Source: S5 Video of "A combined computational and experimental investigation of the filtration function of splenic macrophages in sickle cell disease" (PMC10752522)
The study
The authors combine microfluidic experiments and computer simulations to study how macrophages hold red blood cells (RBCs) from sickle cell disease patients under flow, with normal or low oxygen.

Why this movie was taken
It is one of the experiments used to set the adhesion strength in the model. RBCs from HbSS patients, washed and coated with IgG, are in a microchannel with THP-1 macrophages (differentiated with PMA) on its floor. A gas channel behind a permeable membrane supplies 2% O2, 5% CO2, balance N2 (hypoxia, kept under 10 min); 37°C. A syringe pump sets the flow; in such tests flow velocity is raised stepwise or gradually (exact schedule for this movie not given). Greyscale, unlabelled cells, inverted microscope, single panel. Macrophages in the study are about 16–22 µm across; RBCs are smaller. No clock or scale bar; frame interval not stated, and many file frames are repeats. The caption says "single sickle cell", but more than one cell is seen at the macrophage.

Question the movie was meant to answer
How do sickle RBCs in contact with a macrophage behave under flow in low oxygen, and do they stay attached?

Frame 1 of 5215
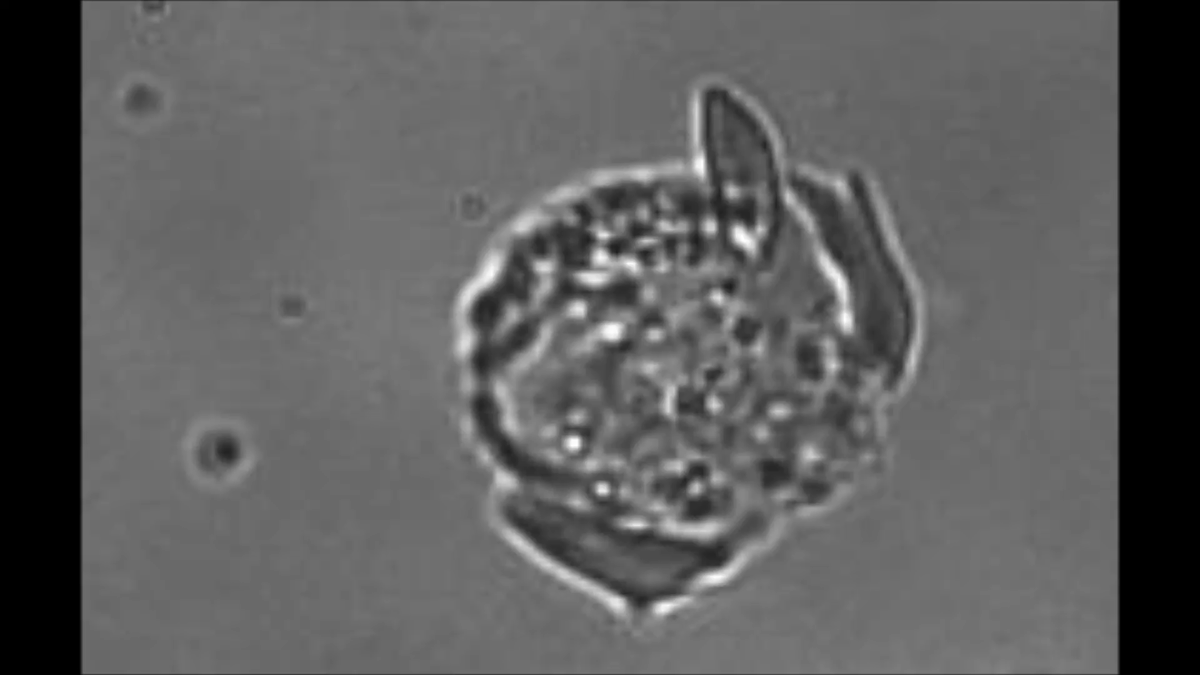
A macrophage is holding three sickle red cells against its surface, the contact by which splenic macrophages capture abnormal or antibody-coated cells from passing blood. Here the IgG on the red cells should engage the macrophage's Fcγ receptors. In other work, enough receptor clustering drives actin to push membrane around the target, so a tether can become engulfment. At 2% O2, deoxygenated HbS polymerises into stiff fibres that distort the red cell. Stiffness may limit how much membrane the cell can press onto the macrophage, while flow drag pulls on whatever stands clear. The experiment sets that drag against adhesion.

The macrophage is rounded and its cytoplasm is full of granules and vesicles, as expected of a phagocyte, although this contrast cannot identify their contents. The red cells are smooth, elongated and pointed, consistent with polymerised HbS, though some could be irreversibly sickled cells that keep this shape even in oxygen. Two lie lengthwise along the macrophage's flank and underside, giving them long contacts. The third stands out from its upper edge, one end overlapping the macrophage and the other free in the fluid, so it is probably the most exposed to drag. Whether that overlap is surface attachment or early uptake, and which way the flow runs, one frame cannot show.

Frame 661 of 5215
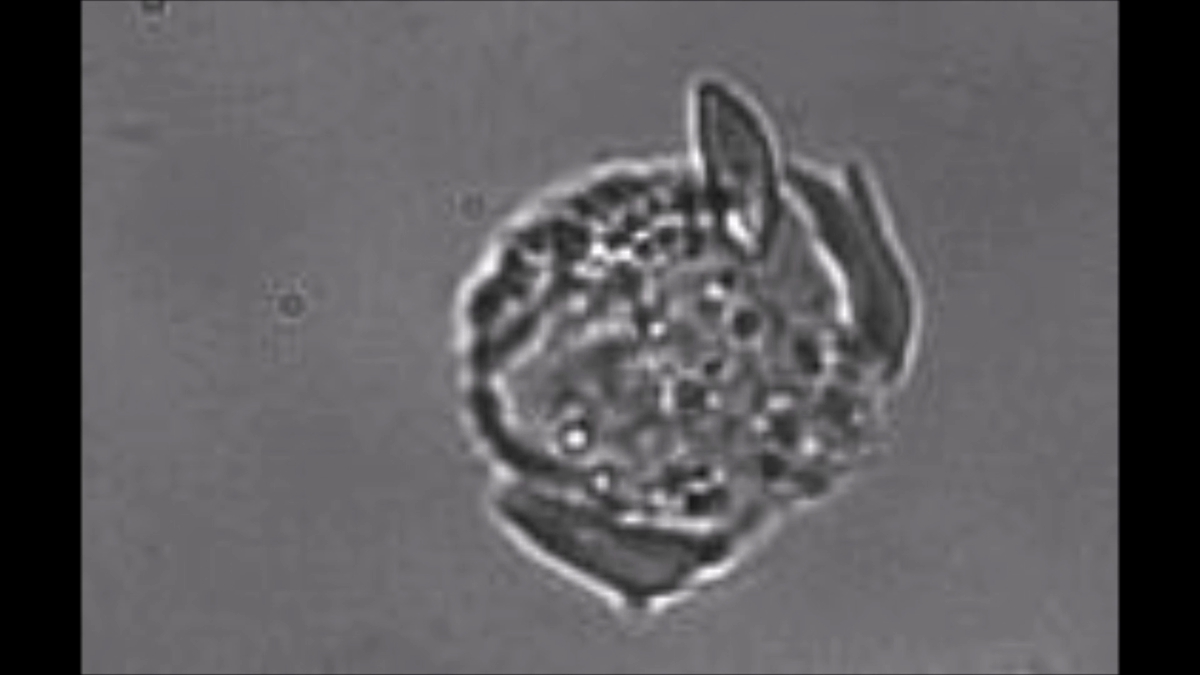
The macrophage keeps hold of all three sickle cells while its interior stays active. Granules near its centre and beneath the upper edge have rearranged, and a bright vesicle left of centre is lost from view as another appears closer to the middle. This probably reflects cytoskeletal transport, though vesicles could also be moving in and out of focus.

The red cells keep their stiff, pointed outlines. The upright cell shifts only slightly and its overlap with the macrophage does not deepen, so there is no sign of advancing uptake; stable surface adhesion fits better, but the elapsed time is unknown.

Drag was probably weak for most of the interval: a small suspended particle lingered beside the macrophage before drifting off, away from the flank-held red cell. A second particle left the same way, suggesting the flow direction. Continued attachment is therefore not yet a strong test of the adhesion.

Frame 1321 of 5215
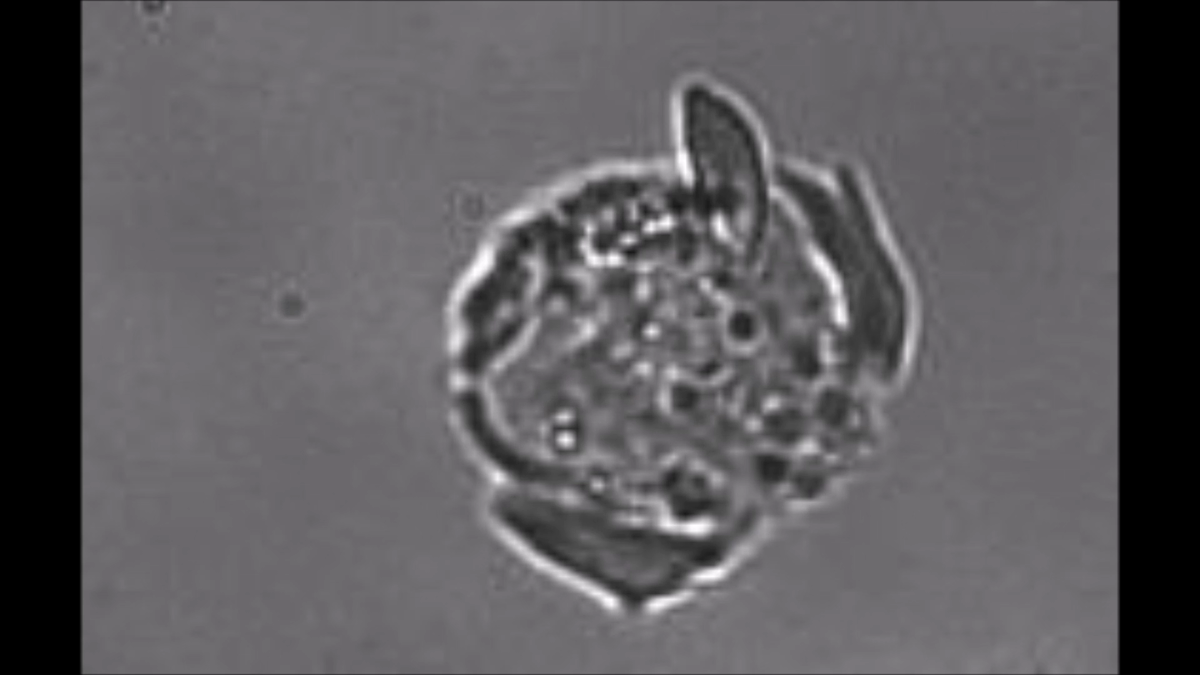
The flow over the macrophage has risen sharply, and all three sickle cells hold. Early in the interval, suspended material that had been loitering now crosses as blurred streaks, one about twice as long as the macrophage within a single frame. They lie close to the flow axis suggested earlier. A pump step would explain this, although the streaks may be out-of-focus cells higher in the channel, where flow is faster.

The upright cell responds most. Its free end leans toward the granule-rich upper edge, slowly at first and then in a small jerk late in the interval, while its other end stays over the macrophage and tapers to a narrow, curved tip. Drag turning a stiff cell about its anchored end fits best; local pulling by the macrophage could contribute. The overlap shows no clear engulfment.

The macrophage's left margin moves the same way by about half as much, and the flank-held and lower cells by about a third, so the body is being sheared unevenly. Drag, cortical actin remodelling or both could do this. Inside, granules near the lower red cell regroup, and the lower-left vesicle now appears as a stacked pair, by movement or focus. None of the contacts is visibly failing.

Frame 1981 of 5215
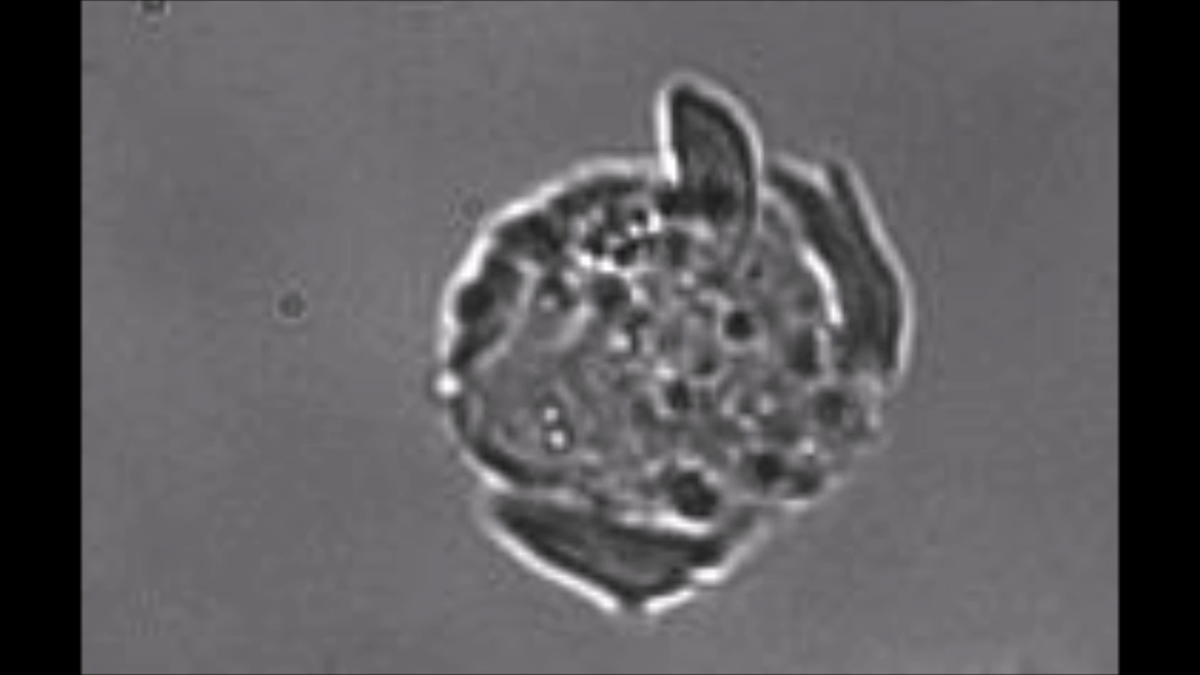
The macrophage keeps all three sickle cells, and the upright one is now travelling with its surface more than pivoting. Both its free end and its tapered, overlapping end move toward the granule-rich side. The exposed part also looks broader while the tail thins and curves, which a slight roll of a stiff, curved cell would explain better than fresh sickling. The overlap does not lengthen, so advancing uptake is still not evident.

The macrophage's left margin creeps outward and the vesicle pair near it moves the same way, while the flank-held cell follows more slightly and the lower cell's point barely moves. Such uneven displacement shows the macrophage deforming rather than simply sliding. The motion runs along the suggested flow direction, so drag from the faster flow could drive it, with cortical actin remodelling as an alternative. A small bright spot also strengthens at the left margin, possibly a membrane bleb or fold, or a vesicle entering focus. The adhesions apparently tolerate this movement without peeling.

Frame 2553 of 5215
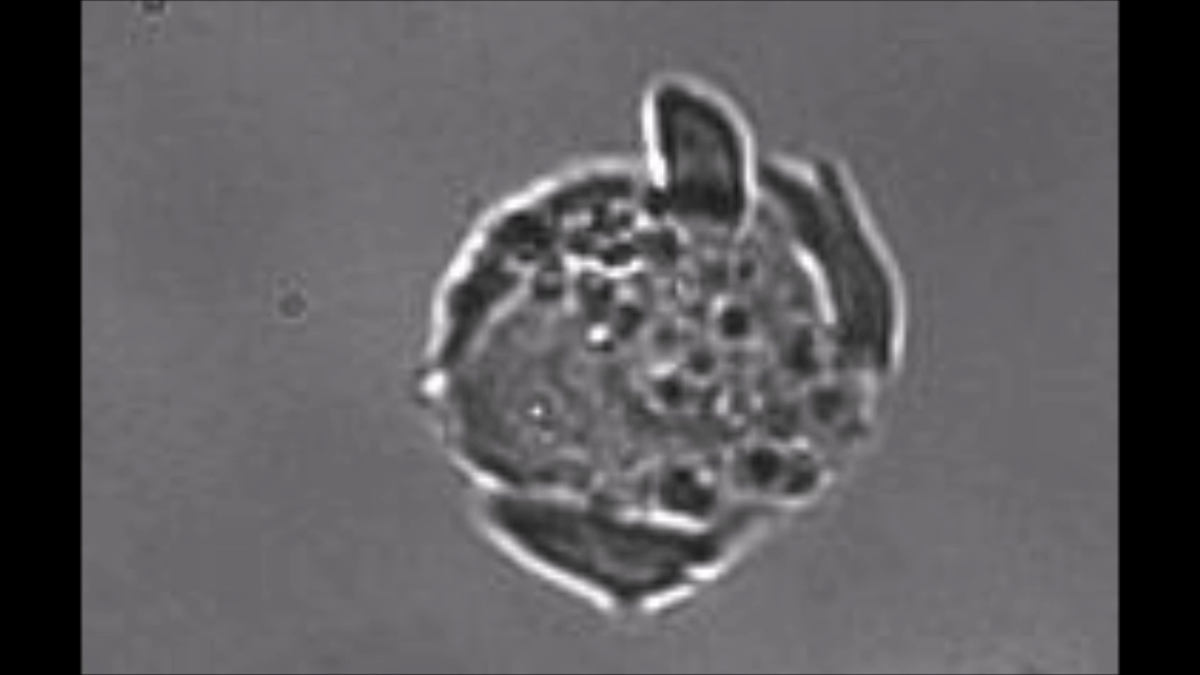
The macrophage keeps all three sickle cells as the upright one turns in its grip. The thin tail lying over the macrophage shortens and mostly fades by mid-interval, while the exposed body broadens into a blunter block. Its tip stays about as far out, so the cell has neither been drawn in nor pulled away. A stiff, curved cell rolling about its long axis or tilting its tail out of focus fits best; loss of some overlapping contact is also possible. Progressive engulfment looks less likely.

The macrophage's left margin continues to advance, and the upright and flank-held cells shift the same way, while the lower cell's point moves about half as far. The motion is not quite steady: now and then the whole group jerks slightly along the suggested flow direction and partly springs back. Brief rises in drag could cause these jerks, with cortical remodelling adding to the slow advance. The bright spot now projects beyond the margin, favouring a bleb or small membrane protrusion over an internal vesicle. Inside, granules gather toward the upper edge and centre, leaving the lower-left cytoplasm smoother; one of the paired vesicles there fades, probably by leaving focus.

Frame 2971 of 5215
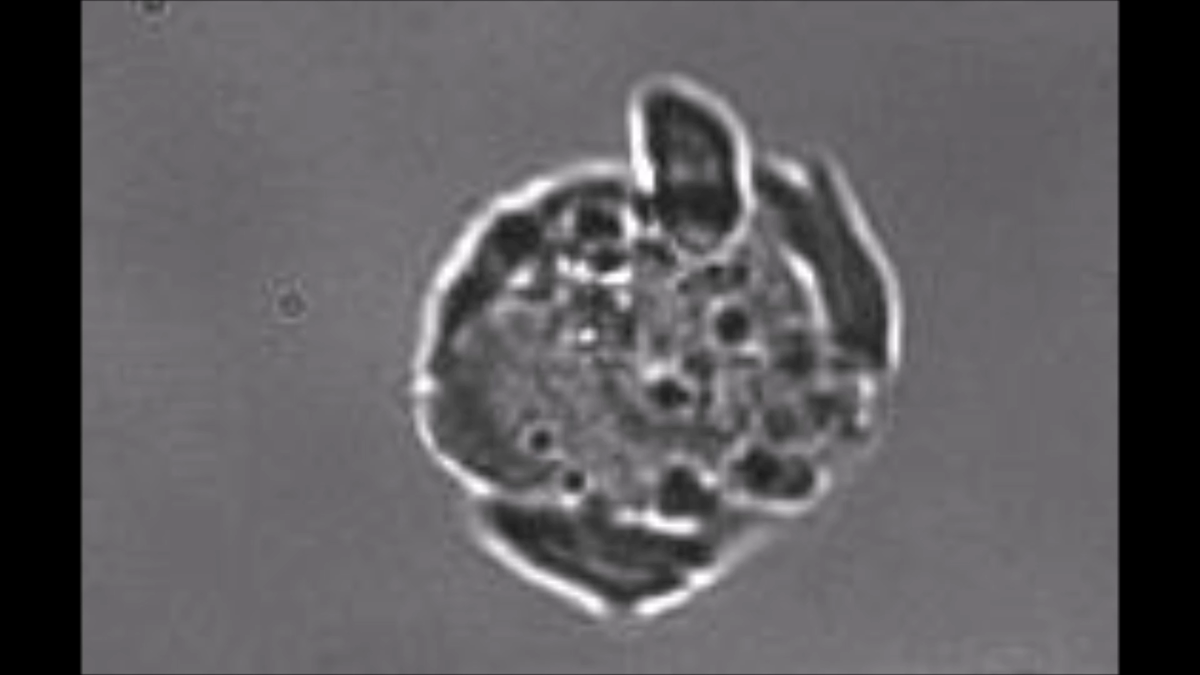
The macrophage and its three sickle cells stay together while flow carries another body past them. Early in the interval a large rounded body, probably a cell, enters on the flank-held cell's side, smears into a long blurred arc below the group and is gone, uncaptured. The flow is therefore fast and still runs in the suggested direction.

The macrophage's lower-left margin bulges outward, most clearly in a short mid-interval step shared by the attached cells. Further small jerks follow, each partly springing back. The margin and red cells jerk farther than the central vesicles, so the body is being deformed rather than simply carried along. Brief surges of drag fit this, although cortical remodelling could also help fill the bulge.

The bright spot dims until almost flush with the outline, and two small vesicles turn from bright to dark in the lower-left cytoplasm. That contrast reversal suggests a small focus change, so the spot need not have been absorbed. The upright cell's overlapping end now appears as a rounded lobe where its tail had faded, perhaps by rolling but at least partly by focus; its free tip stays equally far out. Engulfment remains unproven, and no contact is visibly peeling.

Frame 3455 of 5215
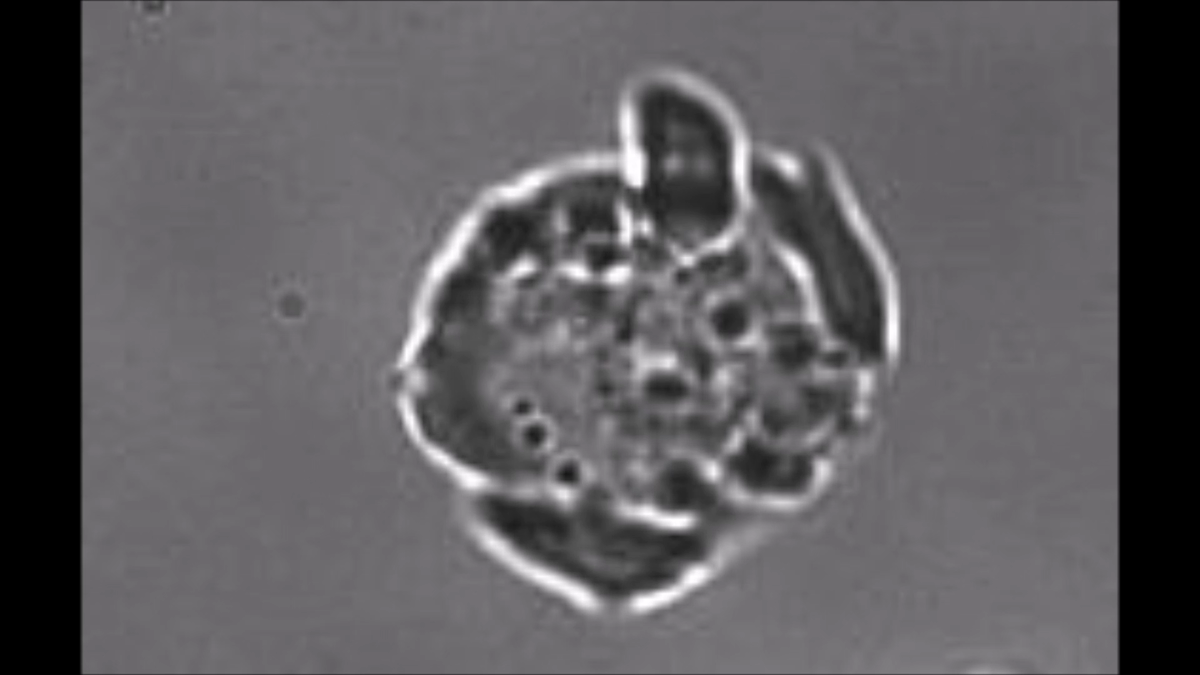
Pulsing drag is now the likeliest driver of the macrophage's advance, and all three sickle cells hold against it. Roughly every 60 to 80 frames the group jerks along the suggested flow direction by less than a hundredth of the macrophage's width, then partly springs back. In the second half of the interval two suspended particles drift slowly, then smear into short streaks just before one of these jerks, so the fluid itself speeds up. Syringe pumps driven by stepper motors can deliver uneven flow (PMC7231304), which may be the source here. The central vesicles jerk about half as far as the margin, as expected if the macrophage is anchored below and sheared above.

The left margin creeps at first, advances faster in the second half, then levels off, leaving a broader, smooth, granule-poor band behind it. Actin-rich cortex that excludes organelles could look like this, though drag may simply be stretching the cell. The bright spot projects as a small knob at this edge, fitting a persistent membrane protrusion or attached particle. A third small, dark vesicle appears beside the lower-left pair, by transport or focus.

The upright cell shifts with the macrophage without deeper overlap, and the flank-held and lower contacts also hold.

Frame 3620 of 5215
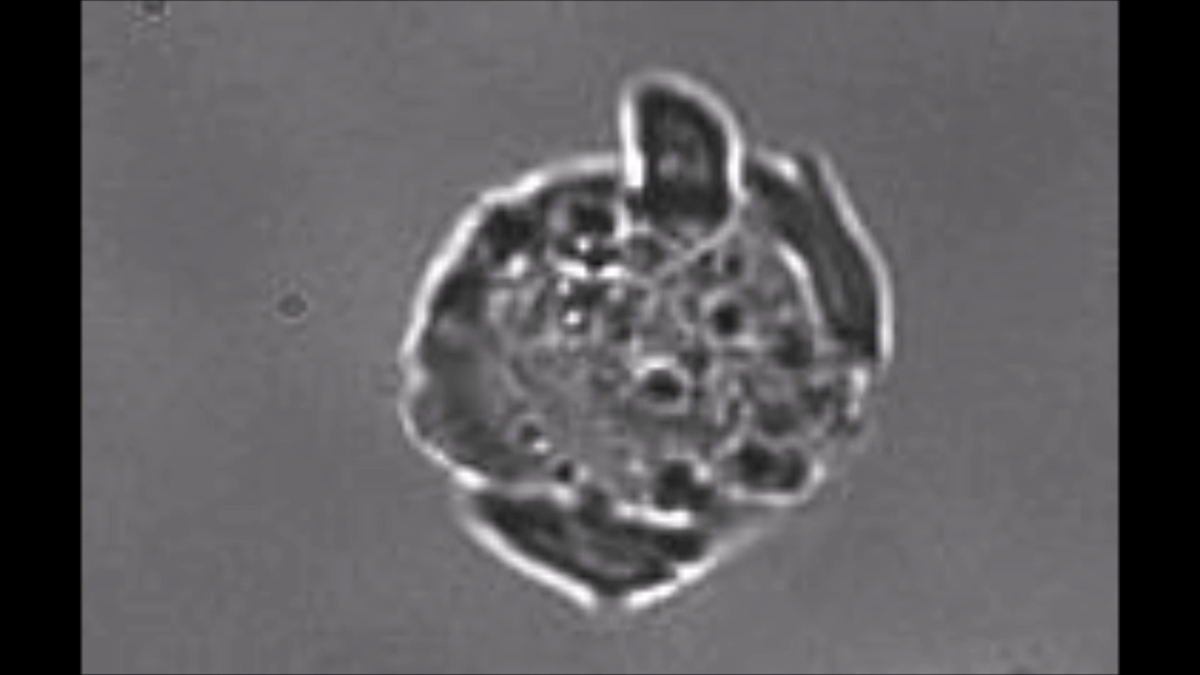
The macrophage keeps its grip on all three sickle cells, and its left-side advance has stopped. The margin is drawn in slightly where the knob projected, leaving a shallow notch between two gentle bulges. A local pull by contractile cortex could do this, or the knob could be tilting out of focus.

Early in the interval, the rounded inner end of the upright cell gives way to a thin, straighter edge running further over the macrophage, while its free tip stays equally far out. Bright granules appear below the upper edge and the upper two of the three dark lower-left vesicles lose contrast at the same time. A focus shift probably explains much of this, and the longer edge does not show uptake.

The flank-held cell moves slightly inward with its contact intact, and the lower cell's point moves only a little. The small jerks along the suggested flow direction continue and mostly spring back, so drag is probably still pulsing while the net advance has stalled. The adhesions appear to be holding, though the force on them remains unknown.

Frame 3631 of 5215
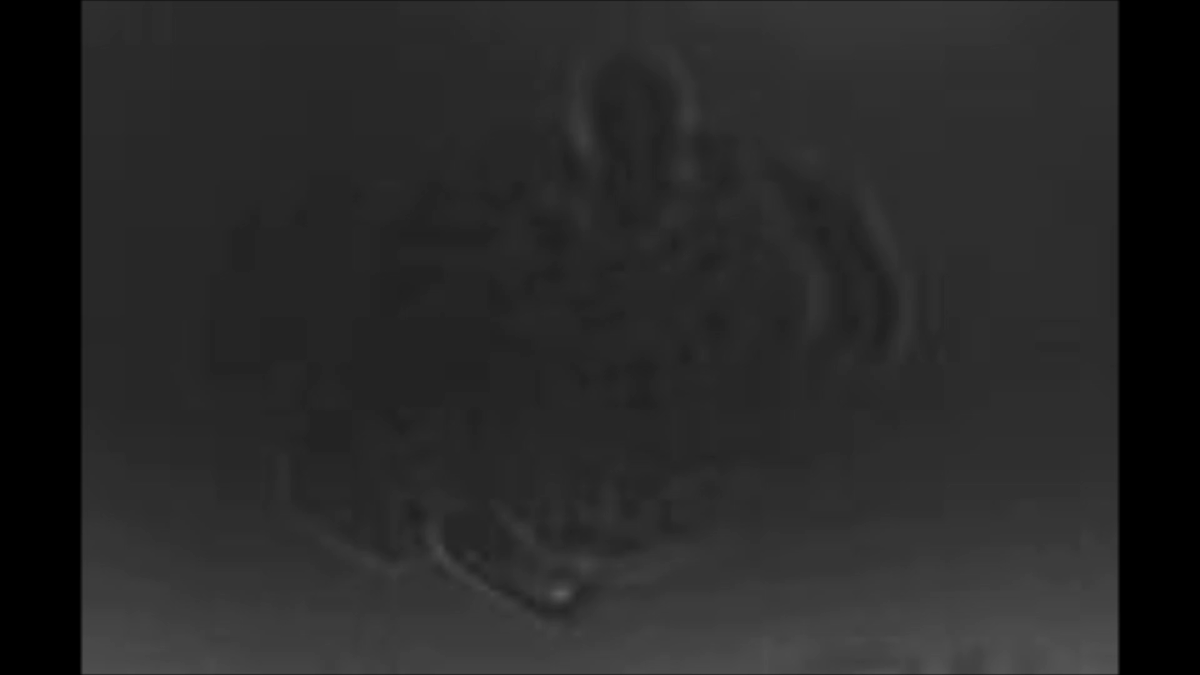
The macrophage still has all three sickle cells beside it, but a new outline has appeared at its lower left. This faint margin lies well beyond the earlier edge, by perhaps a quarter of the cell's former width. The light drops sharply at the same moment, so this is probably a break in the recording with unknown time missing, and the change need not have been sudden. The outline could be macrophage membrane that has spread, by actin-driven protrusion or drag, or a further red cell that arrived during the gap. It meets the lower red cell at a sharp corner, as a separate body might, but the dimness does not allow a choice.

The upright cell and the lower cell's point have shifted the same way, while the flank-held cell stays on the opposite side and looks more bowed. That bowing could come from rotation, a change of focus or further HbS polymerisation. The red cells keep their places around the macrophage, which suggests their attachments survived the gap. The dimness hides the granules and contact zones, so neither partial peeling nor uptake can be judged.

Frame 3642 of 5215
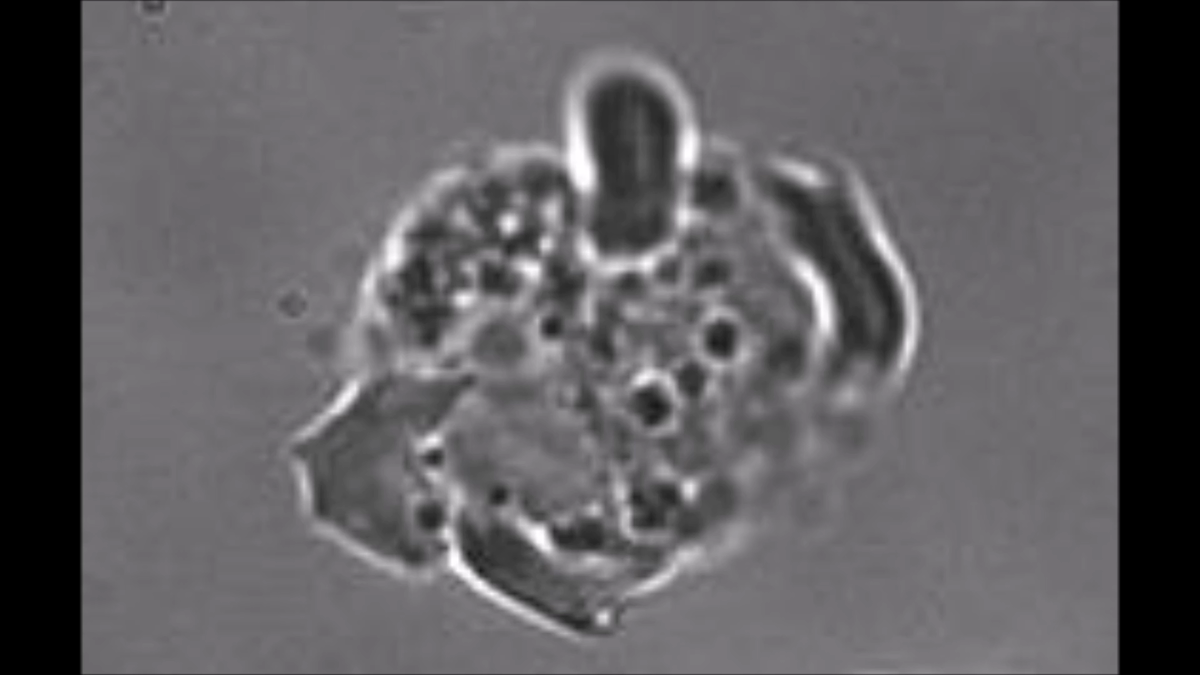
With the light restored, the macrophage is seen still holding the upright, flank-held and lower sickle cells, so these contacts evidently survived the break in recording. The new outline at its lower left belongs to a smooth, granule-free body with straight edges and sharp corners, one reaching inward over the macrophage, and it matches the lower red cell in texture. It is probably a fourth sickle cell, distorted by HbS polymer, rather than an actin-rich lamella, although one view cannot exclude a thin protrusion. If so, it was captured during the missing time, and how it arrived was not recorded.

The upright cell is now a blunt rod with nearly half its length over the macrophage and a rounded inner end. That end is outlined as clearly as the free end, so the cell may simply lie on top; a phagocytic cup is possible but not shown. Several dark, bright-rimmed vesicles stand out centrally, probably through focus as much as trafficking.

Once the light returns, the cells barely move, which shows stable attachment over this short stretch but not how much flow it resists.

